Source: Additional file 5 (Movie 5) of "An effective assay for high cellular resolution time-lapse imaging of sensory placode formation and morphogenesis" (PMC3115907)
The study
The authors culture transverse slices of chick embryo heads in collagen and film the trigeminal (ophthalmic) placode region, where surface ectoderm gives rise to sensory neurons of the trigeminal ganglion. The surface ectoderm was electroporated in ovo at stages 9-10 with fluorescent reporters; slices for this part of the work were imaged at about stages 13-14. No perturbation is applied.

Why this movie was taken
It is the nuclear-only version of the preceding two-colour movie (H2B-RFP plus membrane GFP), made so nuclei can be seen clearly. Grey signal is H2B-RFP, marking chromatin of electroporated ectoderm cells and their descendants; it does not distinguish placode from non-placode cells. Single panel. Labels: ecto, ectoderm; mes, mesenchyme; the dashed line in the opening frame marks the basal edge of the ectoderm. Widefield, 20x objective, 2D projection of a 45 µm z-stack, every 3 min for 336 min (duration and interval given for the paired movie). No scale bar or clock is visible in the frames supplied.

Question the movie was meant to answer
How do labelled nuclei behave over time, in shape, position and number, and where in the tissue?

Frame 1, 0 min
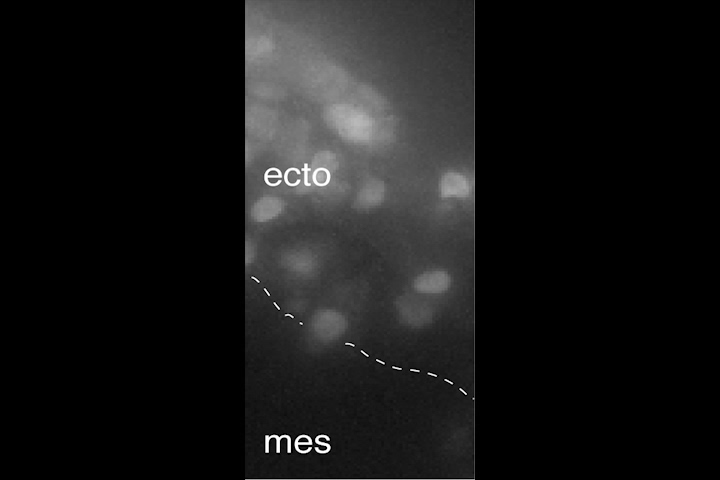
The surface ectoderm here is an epithelium whose outer face is apical and whose inner, basal edge (dashed line) borders the head mesenchyme. At these stages, the ophthalmic trigeminal placode within it is known from other work to produce sensory neuron precursors, which leave through the basal side and later join neural crest cells in the trigeminal ganglion. Cells that keep cycling in such epithelia typically shift their nuclei between apical and basal positions and divide near the apical surface. H2B-RFP follows chromatin, so it can report nuclear movement, division and fragmentation, but not placodal identity or cell outlines.

The ectoderm currently holds labelled nuclei at many depths, as expected of a pseudostratified layer, though the z-projection also overlays nuclei from different planes. Most of the distinct nuclei are smooth ovals, consistent with interphase, and none shows a clear metaphase plate or separating chromatids. The large bright body near the outer surface may be overlapping nuclei or condensed chromatin; one frame cannot decide. One rounded nucleus lies right at the basal edge, in the gap in the dashed line, so its cell is a candidate for delamination, although a basal nucleus alone does not show exit. The mesenchyme is almost free of labelled nuclei, giving a clear background against which any departing ectodermal cell should stand out.

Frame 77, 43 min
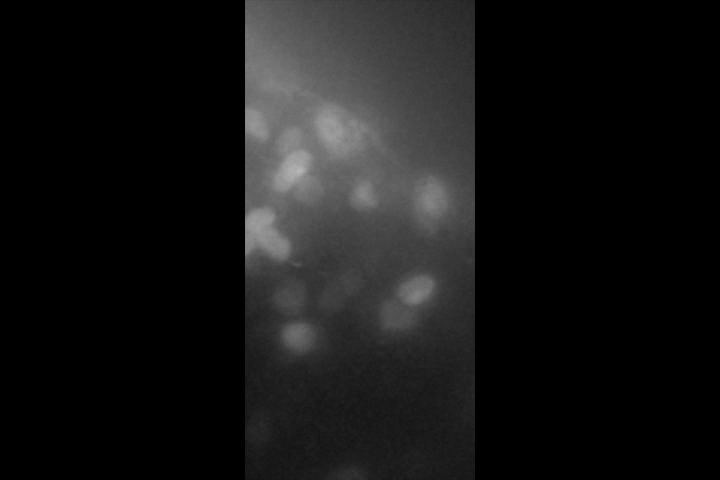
The ectodermal nuclei are moving within the layer, but none clearly leaves it. Most labelled nuclei shift together, including the neighbouring pair in the basal half, so the slice is probably drifting or bending. Individual nuclei also change shape and spacing on top of this: one at mid-depth is now a distinct oval stretched roughly along the apical-basal axis, as expected for nuclei squeezed between tall neighbours. Two others have converged into a V; because they came together, this does not look like separating daughters.

The candidate nucleus stays rounded at about the basal edge, and its small displacement relative to the pair is not evidence of exit. The large apical body now resolves into an oval nucleus beside patchier signal, favouring overlap over condensed chromatin. The once compact nucleus on the more lateral side has become broader and dimmer, through defocus or perhaps chromatin decondensation; no chromatid separation is visible. Only faint, defocused signal lies in the mesenchyme.

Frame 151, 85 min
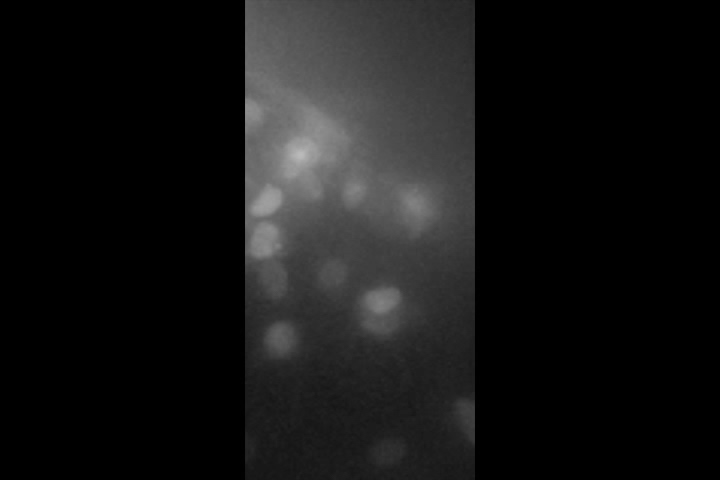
Individual nuclei are now moving along the apical-basal axis in different directions, which argues for active nuclear migration on top of the drift. The elongated mid-depth nucleus advances apically while the pair in the basal half shifts slightly basally. Between 79 and 85 min its stretched signal gives way to a compact, bright body near the surface. This is what interkinetic migration followed by pre-mitotic rounding would look like, but overlapping nuclei could give the same signal, and no metaphase plate or separating chromatids is visible. The V resolves into two distinct interphase-like nuclei, supporting overlap rather than division.

The candidate at the basal edge still has not left; the wider gap above it comes mainly from its dim neighbour rising apically. In the mesenchyme, one labelled nucleus enters from outside the field and a fainter one moves beneath the ectoderm faster than the ectodermal nuclei drift. They are probably ectodermal cells that delaminated earlier, though their exit was not seen and labelled neural crest remains possible.

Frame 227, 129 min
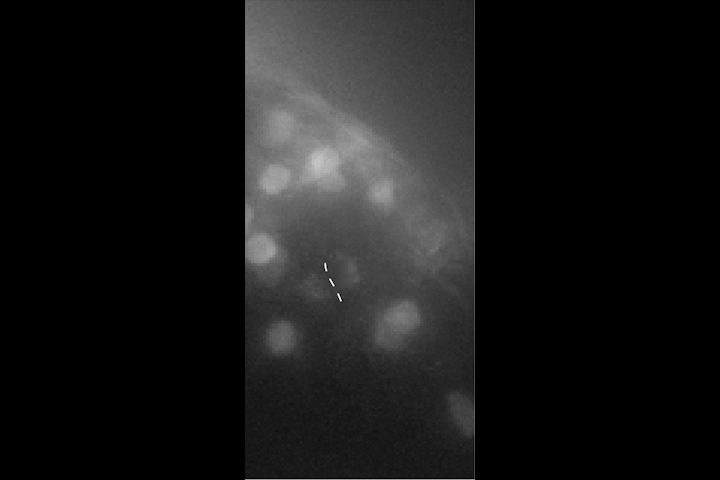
A cell in the basal half of the ectoderm appears to divide without its nucleus first moving to the apical surface. Its dim nucleus, outlined at about 107 min, draws into an irregular, patchy bar by 117 and a narrower, tilted one by about 122, lying along the dashed line drawn at 129. This is probably a metaphase plate that turns before segregation, though the signal is faint. At 129 min it has become two faint chromatin masses on either side of that line, probably the division plane. The masses separate obliquely, one slightly more apical. This suggests anaphase or telophase, but later frames must show two daughter nuclei.

The compact apical body I suggested might be pre-mitotic was a smooth oval nucleus by 93–100 min and has not divided, so overlap explains it better.

Of two vertically stacked neighbours at mid-depth, the upper nucleus moves apically and rounds up while the lower stays deep, consistent with independent nuclear migration. The basal-edge candidate remains in place. The faint mesenchymal nucleus moves deeper and leaves the field, fitting a migratory cell.

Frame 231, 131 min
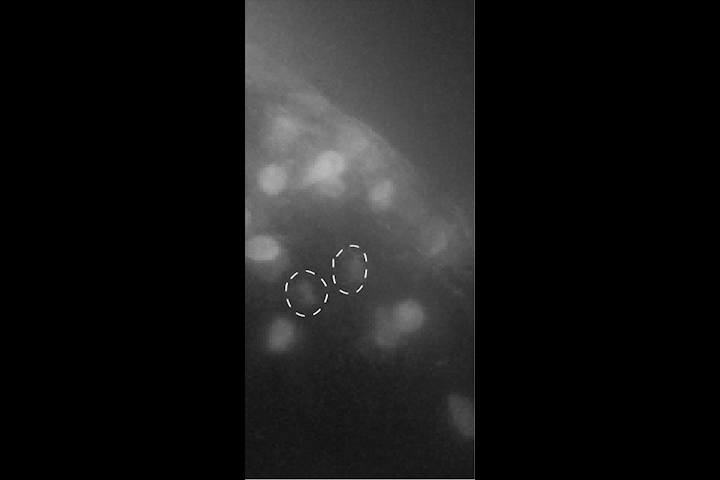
The dividing cell in the basal half of the ectoderm appears to be finishing chromatid segregation. Its two chromatin masses are slightly farther apart than at 129 min, still along the same oblique axis. Each is a short, faint band, roughly parallel to the division plane marked earlier, as expected for two chromatid sets pulled to opposite poles in late anaphase or telophase. Separation within a single imaging interval fits spindle elongation better than the slower drift of interphase nuclei, and strengthens the case for a non-apical division.

The authors' outlines, larger than the chromatin, probably mark the two daughter cells. H2B-RFP shows neither membrane nor furrow, so completed cytokinesis is an inference. The oblique axis could place the daughters at different depths, but says nothing yet about their fates.

Elsewhere, the overlapping pair deeper in the layer resolves into two nuclei, probably through small relative movement rather than division. No labelled nucleus visibly leaves the ectoderm.

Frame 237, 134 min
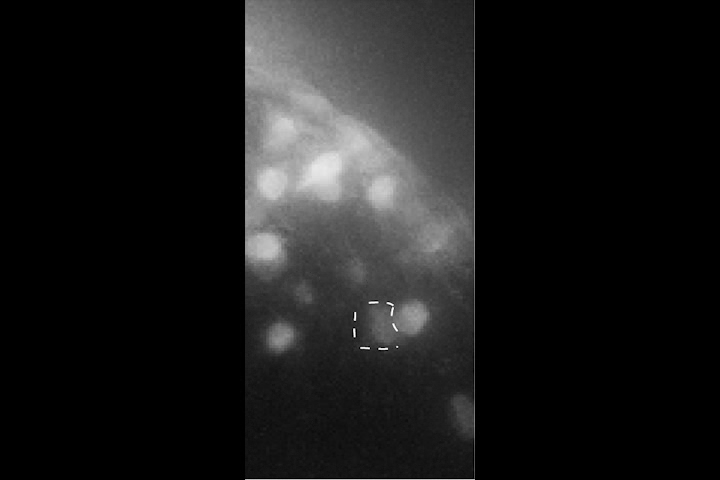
The basal-half division has left two separate, compact chromatin masses. They hold nearly the same oblique spacing as at 131 min, so the rapid separation has apparently slowed. That fits telophase, with spindle elongation largely over and daughter nuclei probably re-forming. Their persistence without outlines strengthens the case for a real non-apical division, although cytokinesis still cannot be seen with H2B-RFP.

The authors now outline the dimmer nucleus of the deeper neighbouring pair. Its signal is broad and diffuse, with no metaphase plate or paired chromatids, and a slightly clearer gap separates it from its brighter neighbour. Since the earlier outline preceded a division, this cell may be the next to enter mitosis, but nothing yet shows that it has.

Nuclei and background brighten together across the tissue, so this is an imaging change rather than chromatin condensation. The basal-edge candidate stays in place, and no labelled nucleus visibly leaves the ectoderm.

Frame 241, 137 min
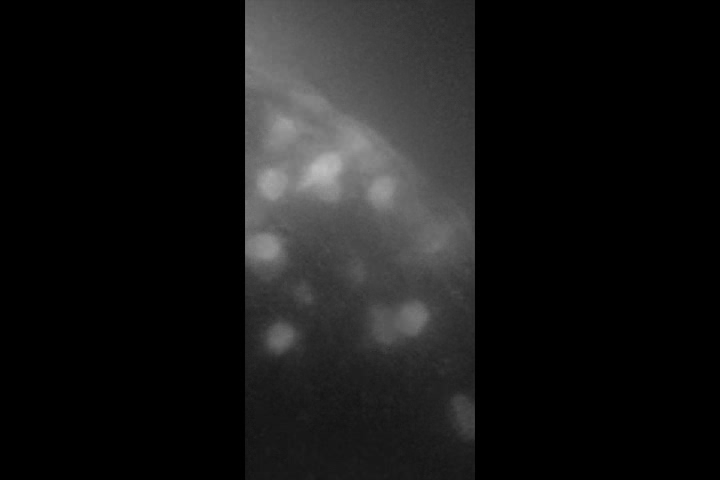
The ectoderm shows no new division or clear nuclear migration over this 3-min interval. The two chromatin masses from the basal-half division hold their oblique spacing for a second interval, so segregation appears to have ended. Both remain small and faint, without the broad, smooth outline of neighbouring interphase nuclei, so the daughter nuclei have probably not yet fully decondensed and expanded.

The dimmer nucleus outlined at 134 min is still broad and diffuse, and partly overlaps its brighter neighbour. Without the outline it looks like an ordinary interphase or slightly defocused nucleus, with no condensed plate or paired chromatids. It could still be approaching mitosis, since early prophase would be hard to resolve here.

Nuclei and background dim together, reversing the earlier brightening, so this does not report chromatin change. The basal-edge nucleus does not advance in this step. In the paired membrane movie its cell body already points into the mesenchyme, so it may be pausing partway through delamination.

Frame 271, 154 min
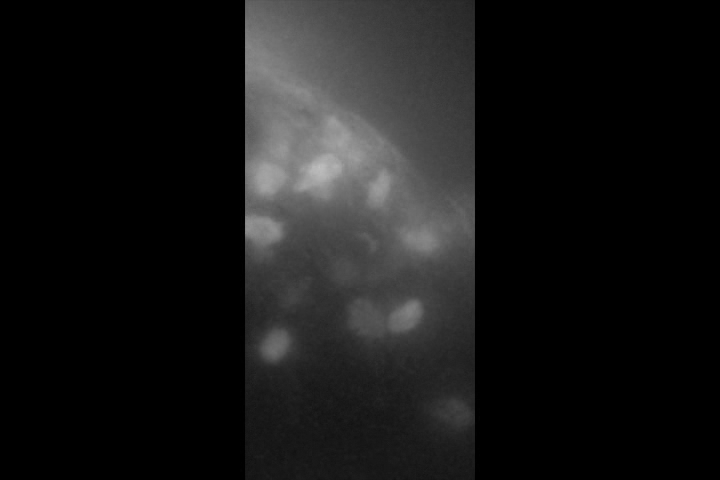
The basal-half division has probably ended with two daughter nuclei returning to interphase. The two compact chromatin masses grow broader, rounder and dimmer, mostly between 140 and 148 min, yet keep nearly the same oblique spacing. Spreading the same H2B-RFP through a larger volume would do this as chromatin decondenses and nuclei re-form. Defocus could contribute, but both expanding at this stage strengthens the case for a non-apical division. Neither daughter has yet migrated apically or left.

The dim nucleus outlined at 134 min separates from its brighter neighbour, which becomes a clearer oval. It stays large and diffuse, with no plate or paired chromatids, so 17 min later mitotic entry is still unsupported.

The basal-edge candidate is probably delaminating. After 145 min its nucleus shifts slightly deeper and lengthens. In the paired membrane movie its cell is now a spindle lying mostly beyond the ectoderm's basal outline, with one process still pointing back to the epithelium and another into the mesenchyme. In the mesenchyme, the labelled nucleus at the field edge moves further into view, blurring as it goes.

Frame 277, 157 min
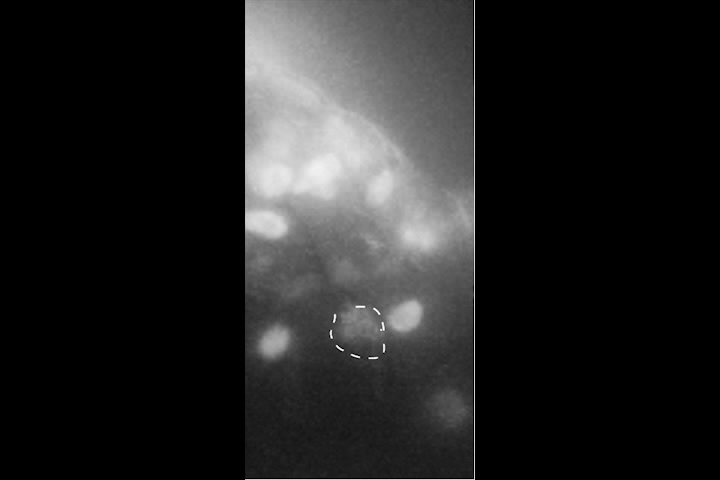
The dim nucleus in the basal half that the authors first outlined at 134 min may now be entering mitosis. Its smooth, diffuse H2B-RFP signal has become uneven and patchy, with a less distinct edge, and a clearer gap separates it from its bright neighbour, which stays a smooth oval. This fits chromatin condensing in prophase or prometaphase, and the earlier basal-half cell also turned patchy shortly before its chromatids separated. Defocus or the raised contrast could exaggerate the texture, and no metaphase plate is visible. The renewed outline extends basally beyond the chromatin and probably traces the cell.

If it divides here, this would be a second non-apical division. The first pair's daughters remain faint, broad patches at similar spacing, consistent with re-formed nuclei.

The delaminating cell hardly moves over this short step and stays beyond the basal outline, so it is not being drawn back into the layer. Nuclei and background brighten together, so this is not a change in H2B-RFP level.

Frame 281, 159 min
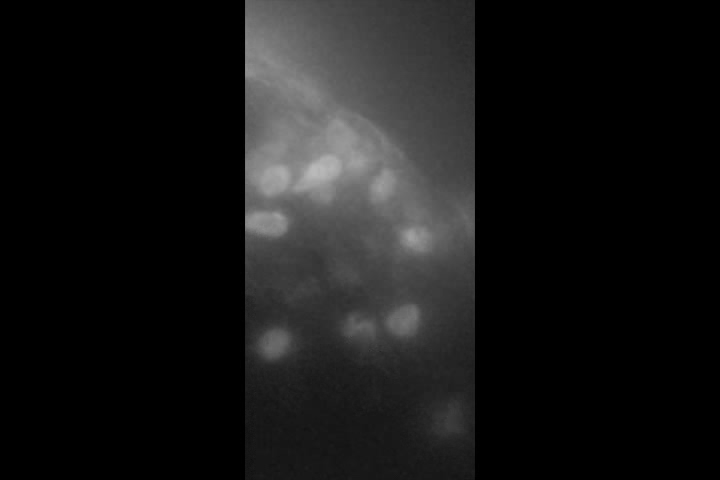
The chromatin of the basal-half cell outlined at 157 min is now visibly condensing, which makes mitotic entry much more likely. Its broad, granular H2B-RFP signal has become a smaller, sharper, irregular mass with bright lobes around a dark notch. It stands out more clearly although the rest of the tissue dims, so the contrast change cannot explain it. Some refocusing could contribute, but a smooth interphase nucleus would not give this lobed shape. The best reading is prometaphase, with chromosomes gathering before alignment. No straight plate or separated chromatids are visible, so division is not yet shown. The cell has not moved apically, so if it divides here this would be a second non-apical division.

Its bright neighbour stays smooth and rounded, as in interphase. Nearer the surface, one nucleus is clearly teardrop-shaped, tapering basally over a dimmer one, probably squeezed between neighbouring cells. The delaminating cell remains just beyond the basal outline.

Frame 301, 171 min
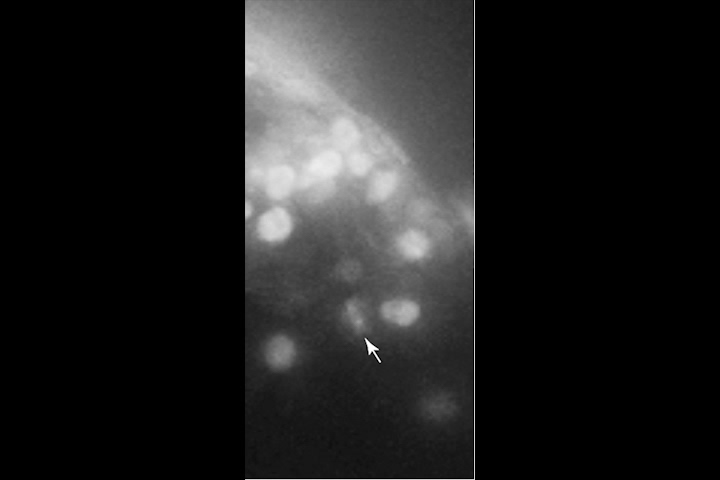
The basal-half cell has probably reached metaphase without moving to the apical surface. Its condensed H2B-RFP signal changes from an irregular arch at 159–163 min to a narrower mass, then to a slim, tilted bar at 171 min. This fits chromosomes congressing onto a plate seen nearly edge-on, and supports the earlier prometaphase reading. If so, microtubules are bringing the chromosomes to the spindle equator, and the chromatids should part across the bar's short axis. The bar is uneven, so very early anaphase is possible, but no separated sets are visible and the second non-apical division is not yet complete.

Its bright neighbour flattens into a wider oval yet stays in interphase. The teardrop nucleus shortens its basal tail and another nucleus near the field edge rounds up, probably as surrounding cells shift or the nuclei tilt. The delaminating cell moves slightly deeper relative to the mitotic cell, widening its distance from the ectoderm as expected if it is leaving. The final brightening is tissue-wide, so it does not report chromatin change.

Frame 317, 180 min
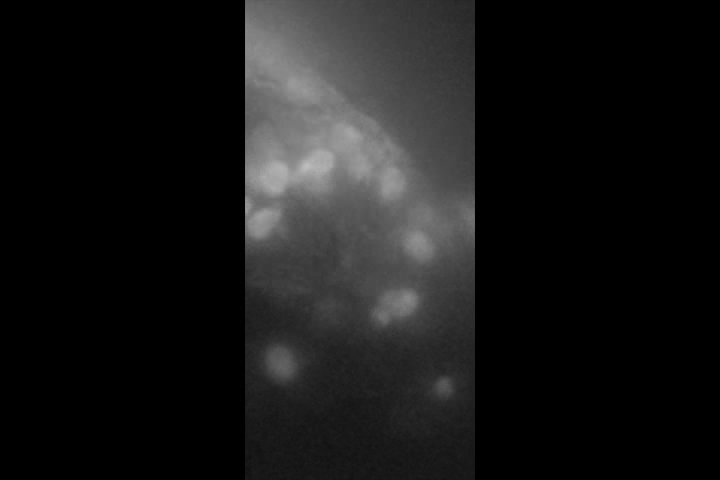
The second basal-half cell has now divided without its nucleus visiting the apical surface, which supports the metaphase reading at 171 min. By 174 min its chromatin has parted across the bar's short axis. One slim, bar-shaped chromatid set lies beside the bright interphase neighbour, and a much fainter set lies across the dashed division plane. They are farther apart at 177 min, when the authors outline two daughter cells, so spindle elongation probably moved them quickly. Sisters should inherit similar H2B-RFP, so the faint one is probably out of focus. At 180 min the brighter sister is a compact lobe against the neighbour, as in telophase. Cytokinesis remains unseen.

The delaminating cell has now separated from the ectoderm. Its nucleus keeps moving deeper while the bright ectodermal neighbour moves apically, so shared drift cannot explain the gap, and the paired membrane movie shows dark mesenchyme between its body and the basal outline. Retraction of the ectoderm contributes as well as the cell's own movement. A deep, diffuse mesenchymal nucleus beyond the division becomes smaller and sharper. Refocusing, chromatin condensation or early pyknosis could explain this. The final dimming is tissue-wide.

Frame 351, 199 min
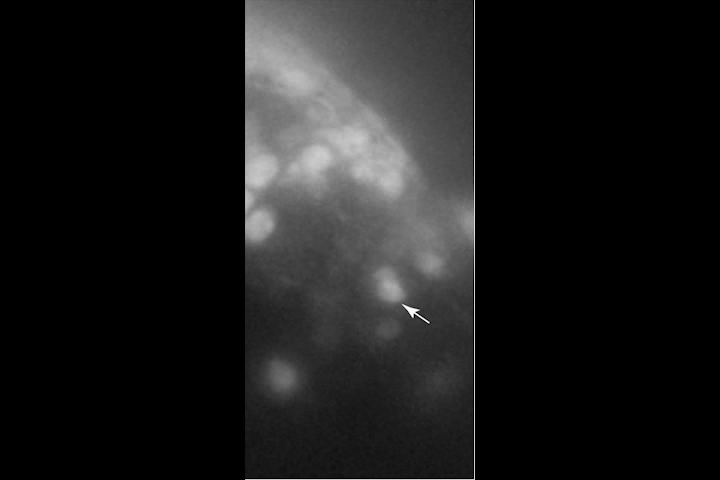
The bright neighbour of the second division has probably started mitosis itself, while still in the basal half. It is a smooth oval through 196 min, then at 199 min, where the authors place an arrow, it is smaller, sharper and notched, with its long axis turned roughly perpendicular. The next nucleus apically does not sharpen with the tissue-wide brightening, so contrast alone is insufficient. Rapid condensation in prometaphase fits best. A tilted metaphase plate or early nuclear fragmentation remains possible, and no separated chromatids are visible.

The visible daughter of the second division parts from this neighbour and becomes broader and fainter from 186 min, ending as a dim round patch. Decondensing chromatin in a re-forming nucleus would do this, though it may also be sinking out of focus.

The deep nucleus that sharpened at 180 min blurs and fades, so a brief focus change now looks likelier than pyknosis. The delaminated cell continues deeper through the mesenchyme, farther from the basal edge.

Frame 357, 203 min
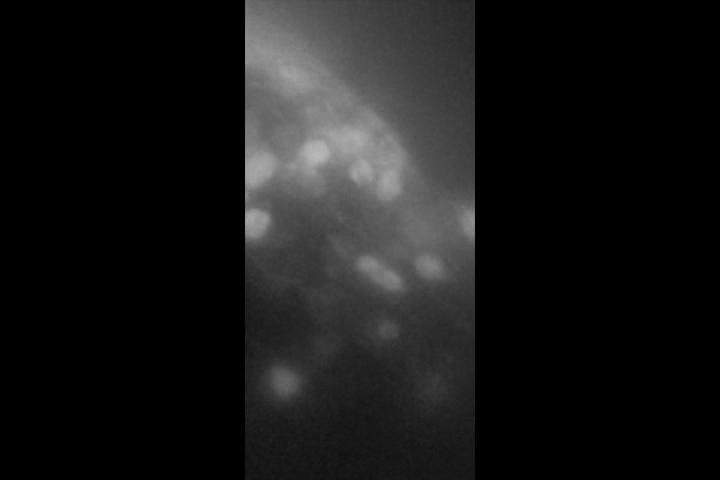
The arrowed basal-half cell reshapes its chromatin within a single imaging step, but division is not yet established. Its notched H2B-RFP mass lengthens and tilts into a small rounded lobe joined to a longer, slimmer one. Early anaphase viewed obliquely is possible. However, the lobes are unequal and the larger is stretched along the line joining them, whereas sister chromatid sets usually form matched bars across it. A tilted metaphase plate overlapping another nucleus, a nucleus squeezed through a constriction, or early fragmentation could also give this shape, so my prometaphase reading at 199 min is less secure. Two separate, similar masses next would favour mitosis.

Its apical neighbour now shows as a clear oval, and the dim, probable daughter of the second division stays separate. Nearer the surface, one nucleus resolves from a crowded group with a dark spot inside, perhaps a nucleolus or the centre of a prometaphase ring. The simultaneous tissue-wide dimming and possible refocusing limit both readings. No labelled nucleus visibly leaves the ectoderm.

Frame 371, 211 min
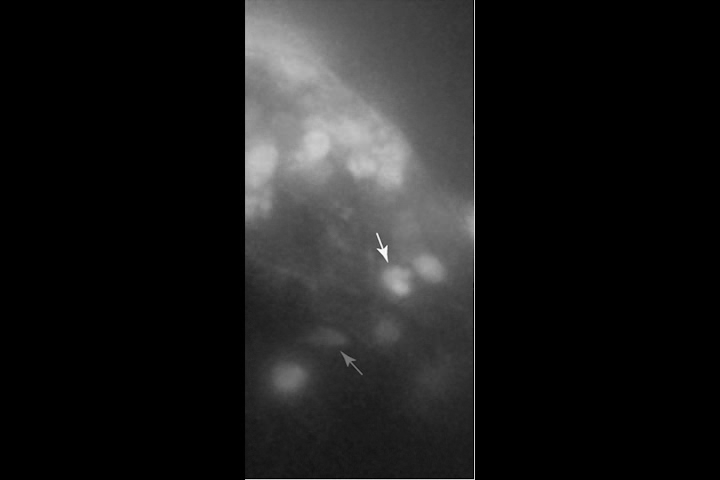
The arrowed basal-half cell breaks its condensed chromatin into unequal parts, so either apoptosis or an abnormal mitosis is under way. By 206 min its joined lobes have split into a large rounded mass, a smaller bright one and a tiny fragment toward the intact neighbour. By 211 min the main masses have drawn back into a compact, lobed cluster. Segregated chromatids should form two matched sets and stay apart, which favours fragmentation. However, the authors label this cell in the paired membrane movie as one that divides before ingressing, and unaligned chromosomes could still be gathering, so death is not established.

Just beyond the basal edge, a second cell probably reaches metaphase in the mesenchyme. The faint nucleus marked by the authors' dimmer arrow is round at 206 min and by 208 becomes a slim, flat bar, as expected for chromosomes aligned on a plate seen edge-on. A nucleus squeezed flat could look similar. If it is mitotic, a labelled cell is still cycling after leaving the ectoderm. The delaminated cell nearby stays rounded.

At the field edge, a smooth nucleus turns patchy while moving apically. That fits early chromatin condensation, but overlap or defocus could mimic it.

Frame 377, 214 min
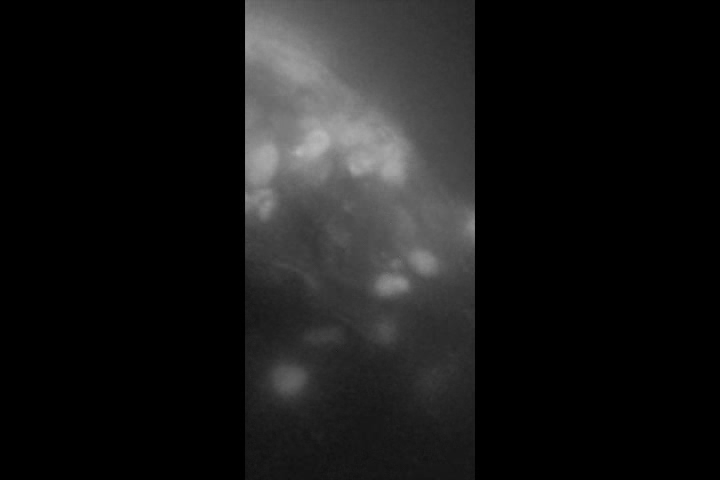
The arrowed basal-half cell is still rearranging condensed, unequal chromatin, which keeps apoptosis ahead of orderly mitosis without settling it. In one imaging step the compact, lobed cluster becomes a broad, flattened mass with two unequal swellings, and a much smaller, dimmer piece now lies apart, toward the intact neighbour. Pieces this unequal fit pyknotic fragments, though a lagging chromosome from an abnormal mitosis could also give a small piece, and a broad plate overlapping debris could look like this. The regathering at 211 min therefore looks temporary, or partly due to overlap in projection. The neighbour stays a smooth oval, so the change is confined to one cell.

At the field edge, the patchy nucleus sharpens into bright lobes around a dark centre. This could be a prometaphase ring or early fragmentation, and a focus shift probably helps reveal it.

The mesenchymal cell just beyond the basal edge keeps its flat chromatin bar, which supports metaphase over passing deformation. The delaminated cell beside it stays put. No further labelled nucleus visibly leaves the ectoderm.

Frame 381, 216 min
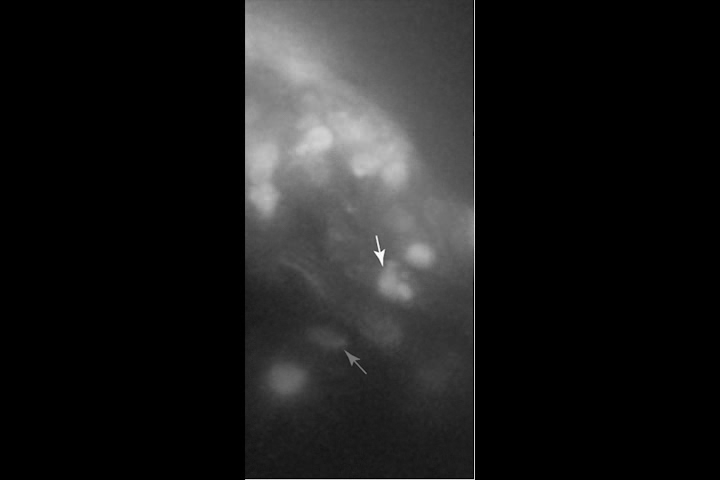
The arrowed basal-half cell still has no two matched chromatin sets, so its fate remains between apoptosis and an abnormal mitosis. Within one imaging step the broad two-lobed mass becomes an irregular cluster: a larger piece drawn out apically, a rounded lobe on its basal side and a small faint piece nearer the intact neighbour. Blebbing of a dying cell, or handling by an engulfing neighbour, could shuffle unequal pieces this quickly. Two lobes starting to pull apart could also be a disordered anaphase, and H2B-RFP shows neither membrane nor spindle. The intact neighbour looks rounder and stays smooth.

At the field edge, the nucleus with the dark centre is again a compact bright mass. Because nearby nuclei blur too, this does not establish a prometaphase ring or fragmentation.

The mesenchymal cell's chromatin bar tilts but stays slim and in place, as a metaphase plate would while its spindle turns, and its two chromatid sets have not parted. The dim nucleus at the ectoderm's basal tip broadens, probably partly through defocus. The delaminated cell stays rounded in the mesenchyme.

